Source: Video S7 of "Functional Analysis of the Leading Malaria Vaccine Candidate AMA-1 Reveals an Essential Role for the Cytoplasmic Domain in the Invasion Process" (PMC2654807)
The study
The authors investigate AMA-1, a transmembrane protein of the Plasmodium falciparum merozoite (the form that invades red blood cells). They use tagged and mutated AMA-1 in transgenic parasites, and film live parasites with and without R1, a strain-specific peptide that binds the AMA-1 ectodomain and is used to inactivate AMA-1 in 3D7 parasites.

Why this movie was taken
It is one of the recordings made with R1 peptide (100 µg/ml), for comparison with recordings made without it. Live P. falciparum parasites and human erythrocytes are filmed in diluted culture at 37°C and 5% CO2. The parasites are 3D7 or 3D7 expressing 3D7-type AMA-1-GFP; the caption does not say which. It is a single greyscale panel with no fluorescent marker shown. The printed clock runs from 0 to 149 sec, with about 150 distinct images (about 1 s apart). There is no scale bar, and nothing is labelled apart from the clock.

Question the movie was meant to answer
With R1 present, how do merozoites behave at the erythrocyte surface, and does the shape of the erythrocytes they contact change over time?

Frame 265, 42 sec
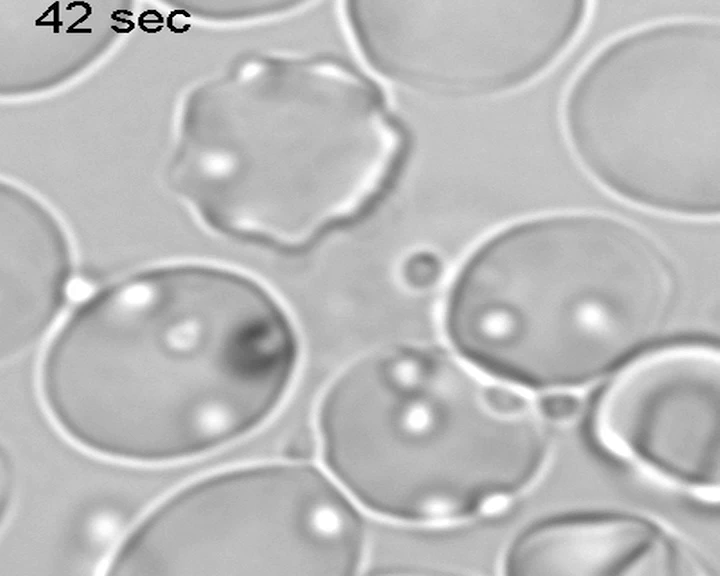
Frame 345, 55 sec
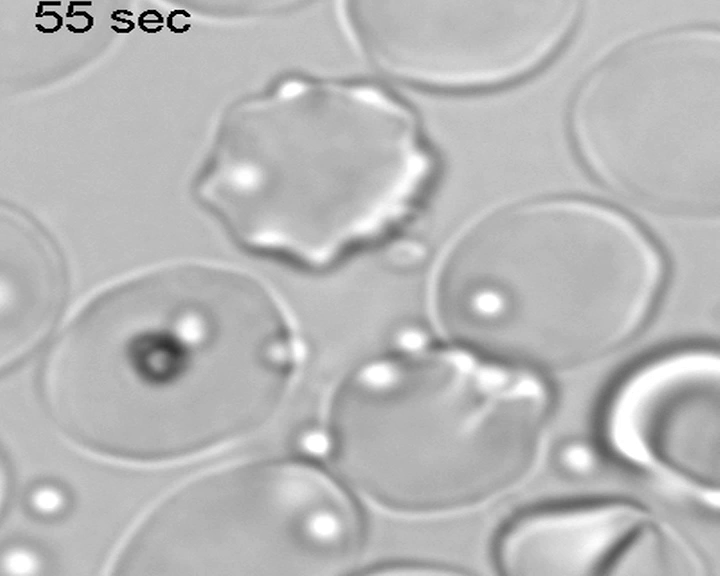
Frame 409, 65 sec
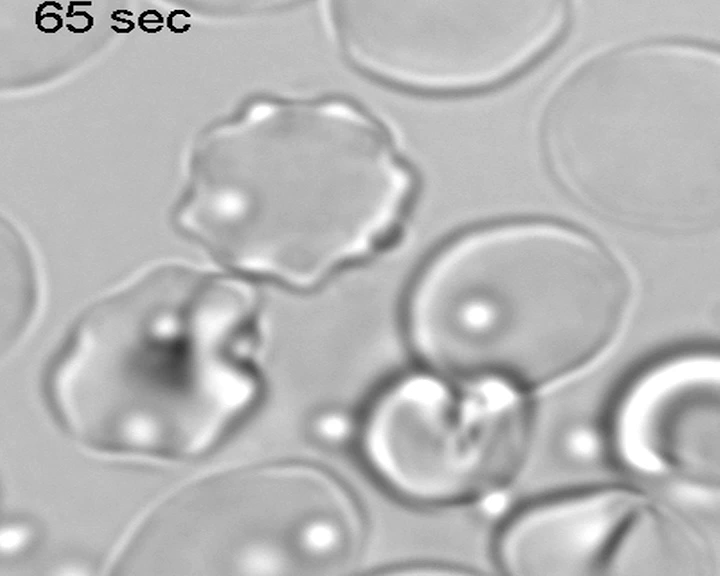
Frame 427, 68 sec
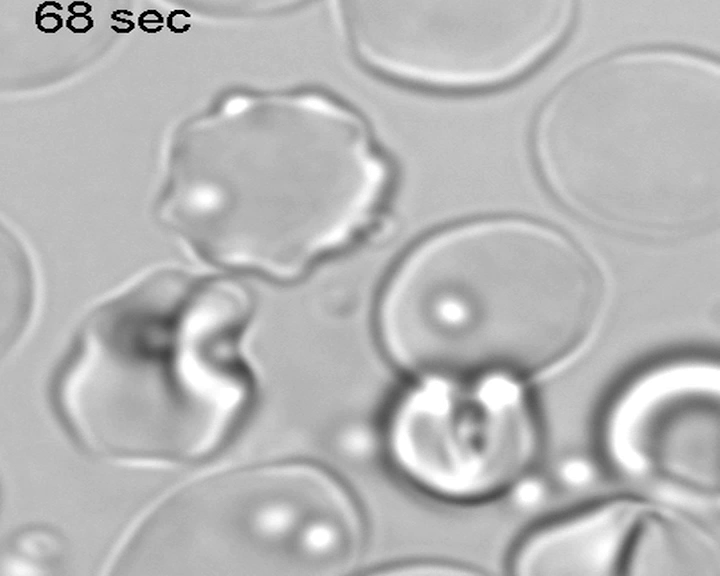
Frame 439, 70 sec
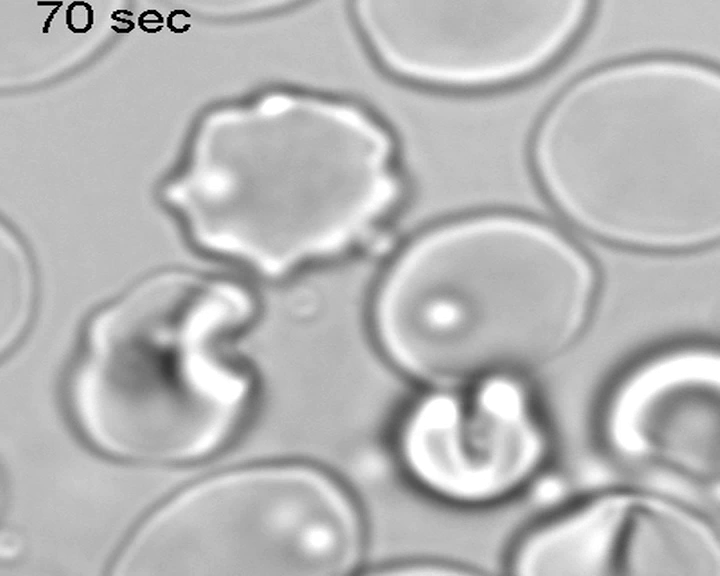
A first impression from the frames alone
Merozoites between two touching hosts provoke only one of them. Seen: at 38-46 sec merozoites lie in the groove where the two erythrocytes touch. The lower cell then creases, folds into a deep cleft and crenates by 101-102 sec. The right-hand cell, pressed against the same contact and carrying its own resident merozoite, keeps a smooth arc throughout. This is a natural side-by-side control: same place, same medium, same R1, and probably the same parasites. Inference: the trigger is directional, perhaps apical engagement or rhoptry discharge into one membrane, and is neither diffusible nor passed on by contact. Alternatively the right-hand host is intrinsically unresponsive. The notes compare the two hosts but do not use the shared merozoites as a control.

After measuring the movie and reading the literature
Only the indented red cell crenates, not its neighbour
In one pair of touching red blood cells, only the cell that a drug-blocked malaria parasite had visibly pushed into shrank and grew spikes, but the parasite sat in that cell rather than being clearly shared by both, so the pair is not the clean side-by-side test it first seemed to be.

Two tests the original claim needs could not be run: which way the parasite's apex faced, and whether one parasite touched both cells at once. There is no marker, and about one image per second. The claim of a natural control with a shared parasite is therefore not established.

The contrast itself is real, in one pair of cells. Between about 54 and 72 s the lower erythrocyte creases, folds around a merozoite and shrinks in projection from 28,443 to 11,853 pixels, then becomes a spiky sphere. The right-hand cell stays between 27,232 and 31,691 pixels. Internal texture rises about tenfold in the lower cell and stays low in the right one. Outline irregularity did not separate the cells, because the tracing skips spicules. Focus changes and repeated frames cannot explain a lasting change in only one cell of a pair.

By 36 s the key merozoite lies within the lower cell's outline, and the right cell's rim runs unbroken above it. The creases point only into the lower cell. Merozoites were on the right cell's edge here at 20-29 s, but none can be followed reliably across. The lower cell also received other contacts, including a strong dent at 9-11 s.

The simpler reading is that the reaction belongs to the cell that the parasite has pushed into. In this movie 2 of 2 deeply indented cells crenate, and 0 of 2 cells bearing a merozoite without such an indentation do. Smooth cells against or near crenated ones occur in all three other scored recordings. Two results weigh against a strict rule. In S5 an indented cell folds but is not clearly spiky before the movie ends. In S2 an already folded neighbour of the crenated cell, carrying merozoites of its own, becomes spiky late, so passage by contact is not excluded there. An unresponsive right-hand cell is also possible. Secretion into one membrane is inference.

The source paper marks this very merozoite in Figure S6 and states that R1 blocks entry but not echinocytosis; the passages read do not discuss the neighbour. The nearest paper, PMC4344246, scores echinocytosis per contacted erythrocyte and describes selection of one host. PMC8206130 placed a calcium flux at the parasite's tip under R1, and PMC11441699 found that non-invading parasites crenate the cell they hold. What is left as new is only that the spared cell was touching the reacting one, once. This is a fair illustration of a known per-host response.

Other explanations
1. Directional choice by one merozoite touching both membranes at once. For: merozoites were on the right cell's edge at this border at 20-29 s. Against: from ~36 s it is inside the lower outline and the right rim is intact; apex not visible. About 10%.
2. Right cell intrinsically unresponsive. For: it carried merozoites throughout and never reacted. Not testable here. About 15% as a contributor.
3. More contacts on the lower cell (dose). For: dents and merozoites at several sites. Against: the right cell also had several contacts early, and folding centres on one site. About 20% as a contributor.
4. Diffusible or contact-passed trigger. For: the upper S2 neighbour becomes spiky late. Against: the right cell here and one neighbour each in S2 and S5 stay smooth while touching. About 5-10%; only shown to be insufficient in those pairs.
5. Focus or repeated-frame artefact. Present, but the change lasts to the end and spares the right cell in the same frames. Under 2%.
Not mutually exclusive, so these do not sum to 100%.

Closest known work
Nearest: PMC4344246 (Weiss 2015; opened). R1-treated merozoites deform erythrocytes normally without invading; echinocytosis is scored per contacted erythrocyte; cytochalasin-D merozoites "select" one erythrocyte, which echinocytoses irrespective of invasion. Same: selective, per-host reaction. Left as new: only that the spared cell here was touching the reacting one, in 1 pair.
PMC2654807 (source; opened): same event and same merozoite marked; no neighbour comparison in passages read.
PMC8206130 (Geoghegan 2021; opened): apical-tip calcium flux and echinocytosis with R1 despite no entry; supplies the reporter missing here.
PMC11441699 (RON11; opened): non-invading merozoites induce echinocytosis of the attached cell (33/44), taken as rhoptry secretion.
PMC11449297 (optical tweezers; not opened, opening of abstract).
All were read by passage, not in full. Searches in checks found no paper on one merozoite between two hosts.

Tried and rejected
First outline tracer had a back-tracking bug and returned constant circles; fixed in a check. Ellipse residual rejected as a crenation score because the tracer skips spicules and it does not separate the cells; area and internal texture used instead. Following one merozoite from the right cell to the lower cell through frames 145-227 was abandoned: identity ambiguous. Apical direction could not be read. Crenation passed between touching cells was looked for in S2, S4 and S5; one ambiguous case, the upper cell in S2. Other movies were scored by eye only.

